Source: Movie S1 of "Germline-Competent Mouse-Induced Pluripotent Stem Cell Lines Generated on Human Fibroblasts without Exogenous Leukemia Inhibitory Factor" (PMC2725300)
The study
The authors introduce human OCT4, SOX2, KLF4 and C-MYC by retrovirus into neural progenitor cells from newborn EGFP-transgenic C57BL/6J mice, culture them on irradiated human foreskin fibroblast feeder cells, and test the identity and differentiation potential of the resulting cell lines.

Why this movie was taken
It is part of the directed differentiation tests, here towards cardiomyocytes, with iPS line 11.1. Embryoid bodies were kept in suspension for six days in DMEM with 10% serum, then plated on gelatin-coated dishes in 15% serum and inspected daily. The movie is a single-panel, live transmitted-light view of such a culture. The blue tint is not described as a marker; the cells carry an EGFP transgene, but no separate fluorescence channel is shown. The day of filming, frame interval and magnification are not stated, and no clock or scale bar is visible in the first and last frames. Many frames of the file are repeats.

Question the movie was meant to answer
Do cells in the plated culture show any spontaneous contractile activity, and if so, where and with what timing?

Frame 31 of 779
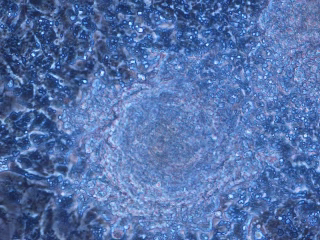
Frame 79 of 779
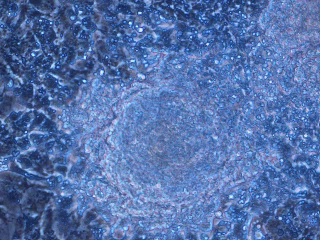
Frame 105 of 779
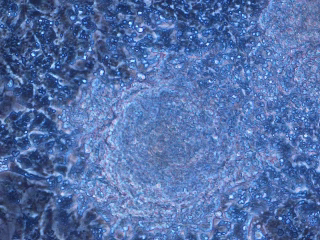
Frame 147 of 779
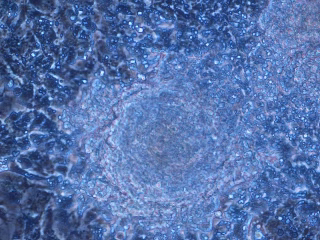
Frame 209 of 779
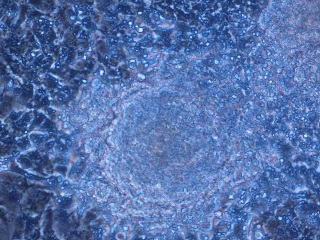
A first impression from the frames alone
One mound contracts spontaneously eight times, as a brief squeeze followed by a long rest. Seen: the rim is drawn inward from all sides near frames 21, 135, 225, 333, 439, 547, 625 and 741, and the kymograph shows eight matching transients with flat tissue between them. About nine-tenths of each recoil is done within 12 to 16 frames, so rest fills most of the cycle. Established: immature cardiomyocytes beat without nerves. Inference: a coupled cardiac patch derived from reprogrammed neural progenitors. Transmitted light cannot exclude another spontaneously active muscle type.

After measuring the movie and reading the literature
A stem-cell mound beats eight times
One plated mound of reprogrammed mouse cells squeezes inward eight times and tugs on its neighbours, which is the beating the paper itself reports as heart-muscle differentiation.

What cannot be tested here comes first: this mound has no cardiac stain, calcium or voltage record, drug test or time stamp, and there is no second movie. Contraction is seen; cardiac identity and electrical coupling are inferred.

One plated embryoid body beats. All 8 of the reader's events are there and no others. Optical flow shows the rim moving inward by about 3-4 pixels from left, right, top and bottom while the frame as a whole shifts by less than half a pixel. The apparent area falls in 8 of 8 beats, by about 19% at the core and 14-15% over the contracting zone. The eight displacement maps almost coincide (correlation 0.992 or more). Surrounding tissue moves too but is mostly stretched, although 11.5% of outside pixels also shorten, so the edge is not sharp. Flow removes only half of the frame difference, so these strains are approximate.

Artefacts do not explain it. Thirteen quiet windows give almost no strain, and no beat copies another. Intervals are 78 to 114 file frames, but repeated frames and no clock prevent a rate in beats per minute.

One part of the observation needs correcting. Recoil reaches a tenth of peak within 12-18 frames in 8 of 8 beats, close to the reader's 12-16. The tissue then creeps on, reaching zero at 62-84 frames in the 6 beats where this was seen. The rest is therefore slow recoil followed by quiet. Its cause was not tested.

The best explanation is a coupled patch of immature cardiomyocytes (about 95%). The protocol and timing support it. The paper's cardiac transcripts do not settle it, since line 4.1 has them and never beat. Skeletal and smooth muscle are unlikely, not excluded.

A second look suggests that the squeeze starts in the east: east leads west in 8 of 8 rises, though clearly in only 5, and relaxes first in 8 of 8 fast falls. The same imbalance lasts into the slow tail, which a short travelling delay would not give, so regional differences in relaxation are also likely. No pacemaker is shown.

The paper already reports the main result: text, the movie legend 'Beating Cardiomyocytes' and Figure 5B. Figure S3 could not be opened. The nearest other paper opened, PMC7169008, shows beating mouse iPS embryoid bodies with stains and drugs. Only measurements of this single mound are added. This is ordinary and correctly seen.

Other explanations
1. Stage knock, focus change or medium flow: against, converging vectors and at most 0.44 px median shift against over 5 px in the mound, quiet windows still. About 1%. 2. Looped or spliced footage: against, closest frames of different beats differ by 2.9-5.5 grey levels and more so with time. About 1%. 3. Skeletal myotubes: expected to twitch along their own axes (established knowledge); no marker tested. About 2%. 4. Smooth muscle: usually slow, but the time base is unknown, so not excluded by speed. About 2%. 5. External pacing: none described, intervals vary. Under 1%. The unequal intervals may be true variation or dropped/repeated frames; this cannot be separated without timestamps.

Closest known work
PMC2725300 (source, opened by passages): same movie and same conclusion. Nearest other paper, PMC7169008 (opened by passages): mouse iPS embryoid bodies plated on gelatin beat spontaneously (48.8 bpm before drug) with troponin and connexin-43 stains and drug tests; different line. PMC3827186 (opened by passages): 59% of mouse iPS embryoid bodies beat at day 14. PMC10339090 (opened by passages): beating mouse ES embryoid bodies, calcium spikes, troponin T. PMC8178324 (opened by passages): interbeat interval and CV from video of mouse primary and human ES cardiomyocyte clusters. Left as new: only the numbers for this one mound (strain map, slow tail, east-west order); no new kind of behaviour. PMC4700458 and PMC4575154 were seen as abstracts only.

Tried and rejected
Stage drift and focus artefact. Looping. Partial beats: bumps near frames 499 and 611 carry no strain (0.0025 and 0.0009). Strain depending on the preceding interval: Spearman 0.16, p 0.73, n = 7 intervals, so none shown, with little power. Perfect restriction of shortening to the mound: narrowed, 11.5% of outside pixels also shorten. Flat rest: rejected. A check failed on a library argument and was replaced by dense flow.

